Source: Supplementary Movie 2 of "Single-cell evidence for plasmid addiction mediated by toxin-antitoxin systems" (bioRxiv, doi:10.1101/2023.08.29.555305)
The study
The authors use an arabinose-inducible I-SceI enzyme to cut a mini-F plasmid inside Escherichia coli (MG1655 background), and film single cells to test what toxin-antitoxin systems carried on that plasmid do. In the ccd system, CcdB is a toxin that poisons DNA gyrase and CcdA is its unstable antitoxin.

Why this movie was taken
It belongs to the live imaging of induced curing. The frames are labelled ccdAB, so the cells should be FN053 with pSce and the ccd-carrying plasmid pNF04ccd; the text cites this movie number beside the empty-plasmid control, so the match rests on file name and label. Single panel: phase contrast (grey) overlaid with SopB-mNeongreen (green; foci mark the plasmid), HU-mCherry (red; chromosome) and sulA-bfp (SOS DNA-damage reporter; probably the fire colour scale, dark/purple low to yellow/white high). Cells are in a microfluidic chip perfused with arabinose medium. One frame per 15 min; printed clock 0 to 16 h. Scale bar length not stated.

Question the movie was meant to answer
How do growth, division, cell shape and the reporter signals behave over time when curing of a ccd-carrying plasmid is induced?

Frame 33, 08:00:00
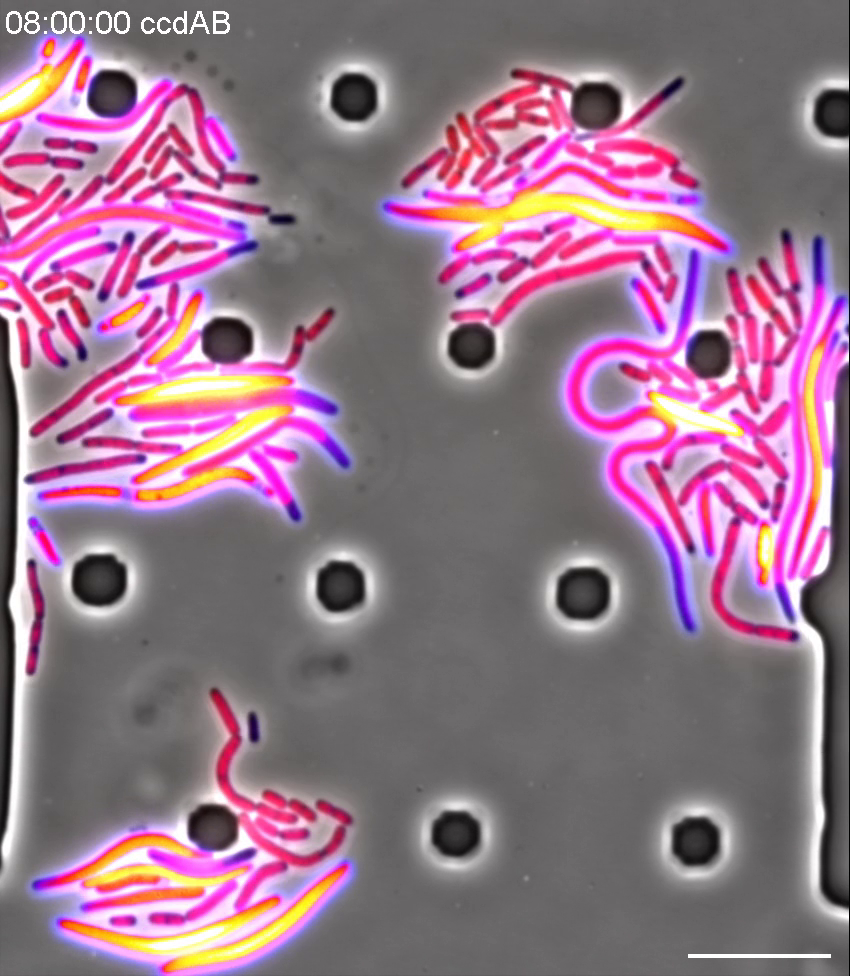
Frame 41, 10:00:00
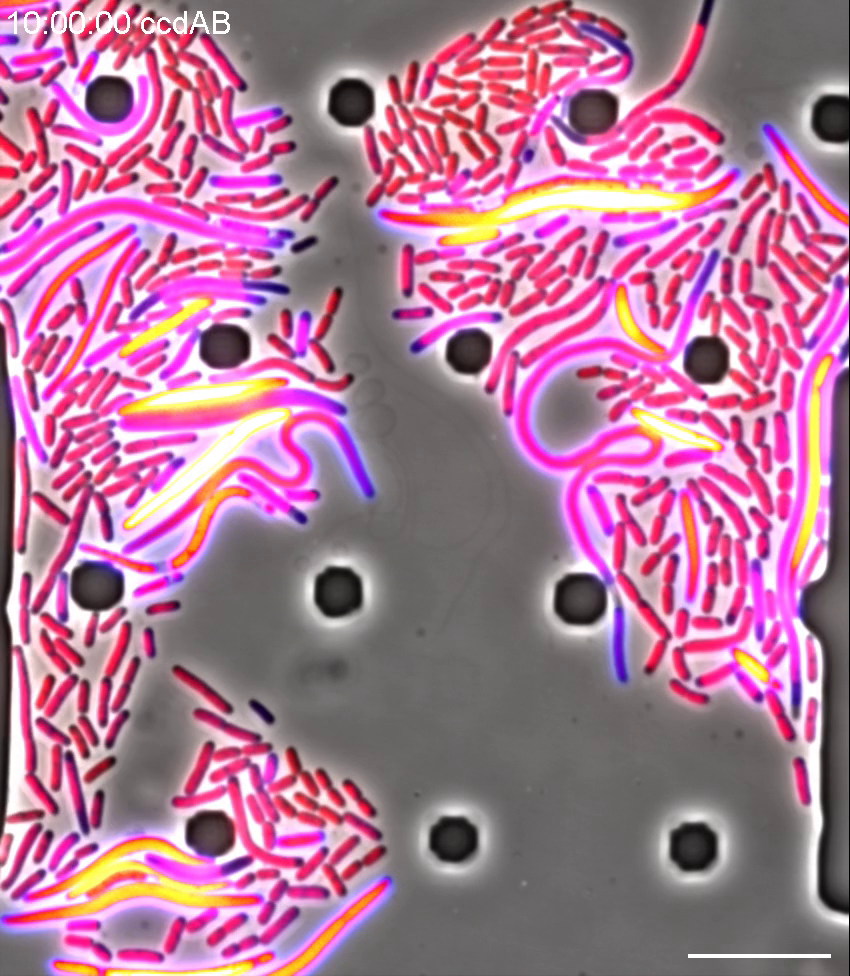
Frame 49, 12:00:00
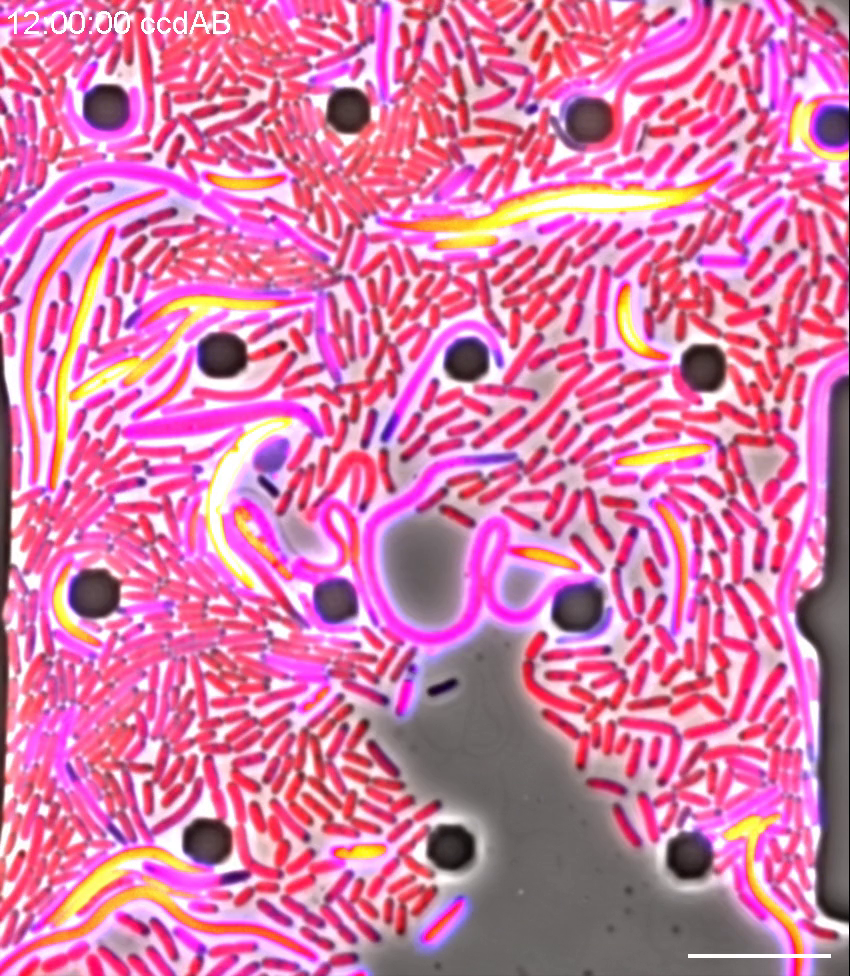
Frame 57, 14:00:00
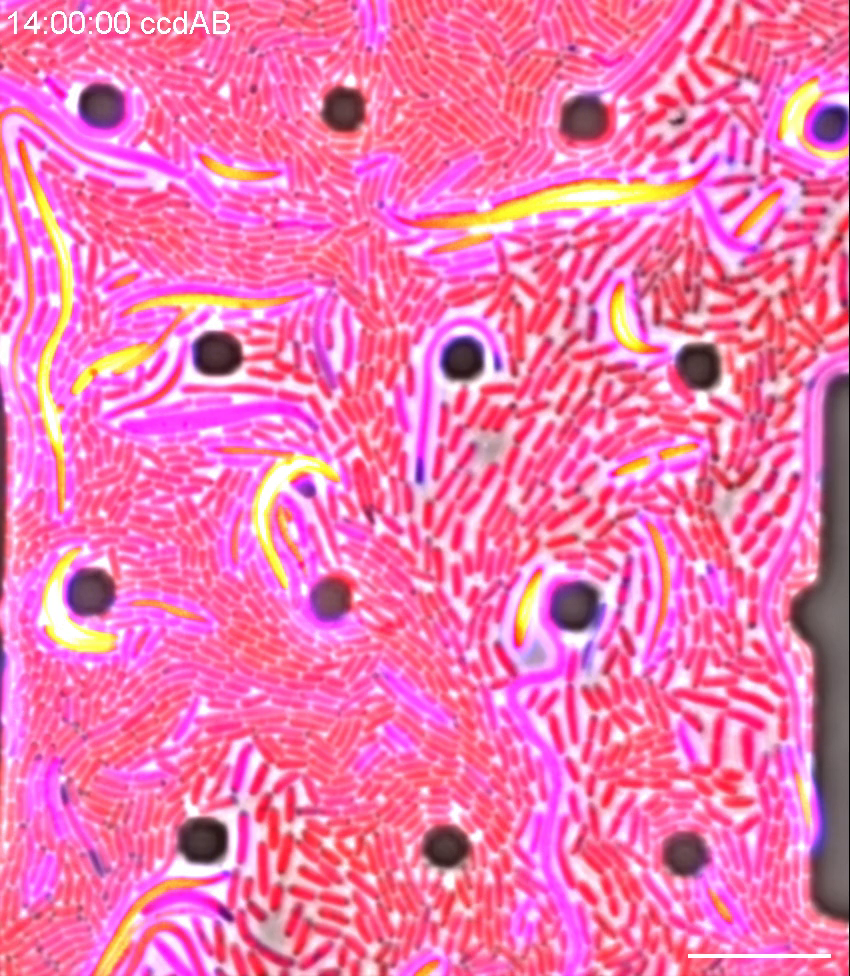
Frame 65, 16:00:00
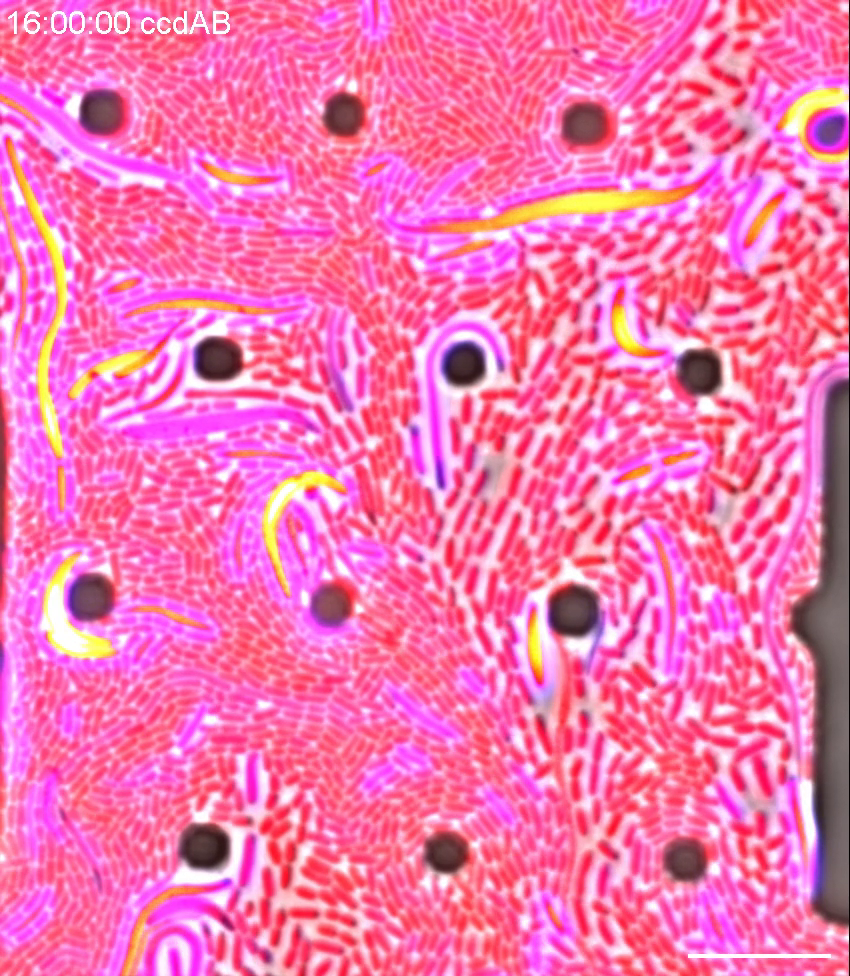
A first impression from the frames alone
A DNA-poor tail fragment appears to keep its contents longer than the nucleoid-bearing body it came from. Seen: at 09:15 a middle compartment of the tail loses its sulA reporter, and by 10:00 the tip is a separate HU-poor piece. A thin, slowly fading reporter-positive crescent of similar size can be followed beside the pillar to 16:00, although the main body loses its reporter at about 14:45. Inference: a septum sealed off a nearly chromosome-free compartment that stayed membrane-tight for almost seven hours without growing. This suggests that late lysis needs something active in the nucleoid-bearing body, such as continued envelope synthesis, gene expression or tension, and not just age or absence of growth. Mechanical pull on the long body is an alternative. The fragment's identity in the crowded frames is probable, not certain.

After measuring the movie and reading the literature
DNA-poor tail tip outlasts its parent filament
In one dying E. coli filament, a chromosome-poor tip became separated from the body, stopped growing and kept its fluorescent protein to the end of the movie although the body lost its own; but another chromosome-poor stretch of the same filament emptied first, so this single case does not show that lacking DNA protects.

What cannot be tested comes first: there are no raw channels, membrane dye or viability stain, so septa, membrane tightness and the cause of loss remain unknown. The claim rests on one tip.

The first reader's observation holds. A ccd filament grows a tail with SOS reporter but little HU. At 09:15 a middle stretch loses its reporter within one frame, while the tip beyond it and a short neck before it stay blue. The tip, about 90 px long, stops growing, bends around a pillar and can be followed by eye in every frame to 16:00, its reporter proxy falling only from 126 to 110. Automatic masks break in some crowded frames. The body loses its reporter abruptly at 14:45 but keeps HU. The tip thus persisted 6 h 45 min after the split and outlasted the body by at least 75 min.

The interpretation, that late lysis needs something active in the nucleoid-bearing body, is not supported. The stretch that emptied first was itself chromosome-poor, 22 frames before the body. A second ccd filament gained a similar empty stretch with reporter on both sides. In the parDE movie, whose toxin also inhibits gyrase, two chromosome-poor tips lost signal in the same frame as their body (by eye). So 1 of 3 tips outlasted its body, and chromosome-poor stretches emptied before their neighbours in 2 of 2 ccd filaments.

My preferred account is that septa divided this tail and the parts failed at different times, the tip not before filming ended. The parDE filament speaks against independent failure as a rule, and so may the later darkening in the second ccd filament (not traced). The grey gaps vary in length and those in parDE vanish at the end, so retracted cytoplasm is possible.

The timing of the body's loss needs caution. Loss counts rise locally at 14:45 in 3 of 3 microfluidic movies, and cells in the empty-plasmid movie jump then, though those in the ccd field do not. Counts were higher earlier in two of the movies and respond to movement. A shared disturbance is a lead only.

The paper reports ccd filaments, 0.6% lysis without prophage and cytosol loss in parDE cells. I found no account of separate compartments, but two supplementary figures were not available. Long function of chromosome-free E. coli and tip division under gyrase stress are known. What is left is one worked example; a compartment survival count with a membrane dye would decide.

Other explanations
1) Nucleoid-dependent activity drives late lysis and the tip is spared. For: 1 non-growing HU-poor tip survives. Against: HU-poor stretches emptied first in 2 of 2 ccd filaments; 2 of 2 parDE tips went with the body. About 10%. 2) A mechanical or chip-wide disturbance broke the long body. For: single-frame loss at 14:45; pixels losing BFP rise locally at that frame in 3 of 3 microfluidic movies (main 1080 to 4889, empty plasmid 150 to 7486, parDE 476 to 1688); flow jumps in the empty-plasmid movie (median 1.2 to 4.9 px) and parDE 95th-percentile flow is its highest of f53-f65 (15.4 px). Against: the main movie shows no flow jump (1.6 px) nor does the parDE median (1.1 px); the main and empty-plasmid counts were higher earlier (up to about 10,000 and 13,700), and the count also responds to movement; a shared run is not stated. About 30% as trigger of the body loss; compatible with the best explanation. 3) The grey stretch is retracted cytoplasm, not an emptied compartment. For: its length varies, and the parDE gaps vanish at f60. Against: in the ccd tail the tip does not shorten when it appears. About 30%; untested. 4) The crescent is another cell or pillar glare. Against: visual continuity. For: mask breaks. About 7%. 5) Bleaching or display scaling. Against: abrupt and local. Under 3%.

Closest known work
Nearest: PMC10899753 (opened by keyword; published version of the source): same system and movies; reports ccd filaments, lysis rate, parDE like ccd, and earlier reports of anucleate cells; no compartment-by-compartment fate. PMC7104398 (opened by keyword): chromosome-free E. coli SimCells stay functional about 10 days; same long persistence without a chromosome, made by chromosome cutting rather than filament septation. PMC9839882 (opened by keyword): ciprofloxacin filaments bud mainly at tips; same geometry and target, but the buds described divide and contained chromosome. PMC6147132 and PMC5345879: abstracts only. Left as new: one described example of a filament whose parts lose contents at different times.

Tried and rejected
Mask tracking of the crescent fails in parts, so identity rests on viewing each frame. The global BFP-loss count is inflated by movement in crowded frames and is not used as a lysis rate. Fixed boxes on the parDE tips were rejected: the filament leaves one box at f60 and other cells enter the other; that comparison is by eye. Glare and bleaching were tested and found unlikely. Not done: survival comparison of HU-poor and HU-rich compartments; tracing of the second ccd filament after f45; raw-channel analysis and dyes (not available).

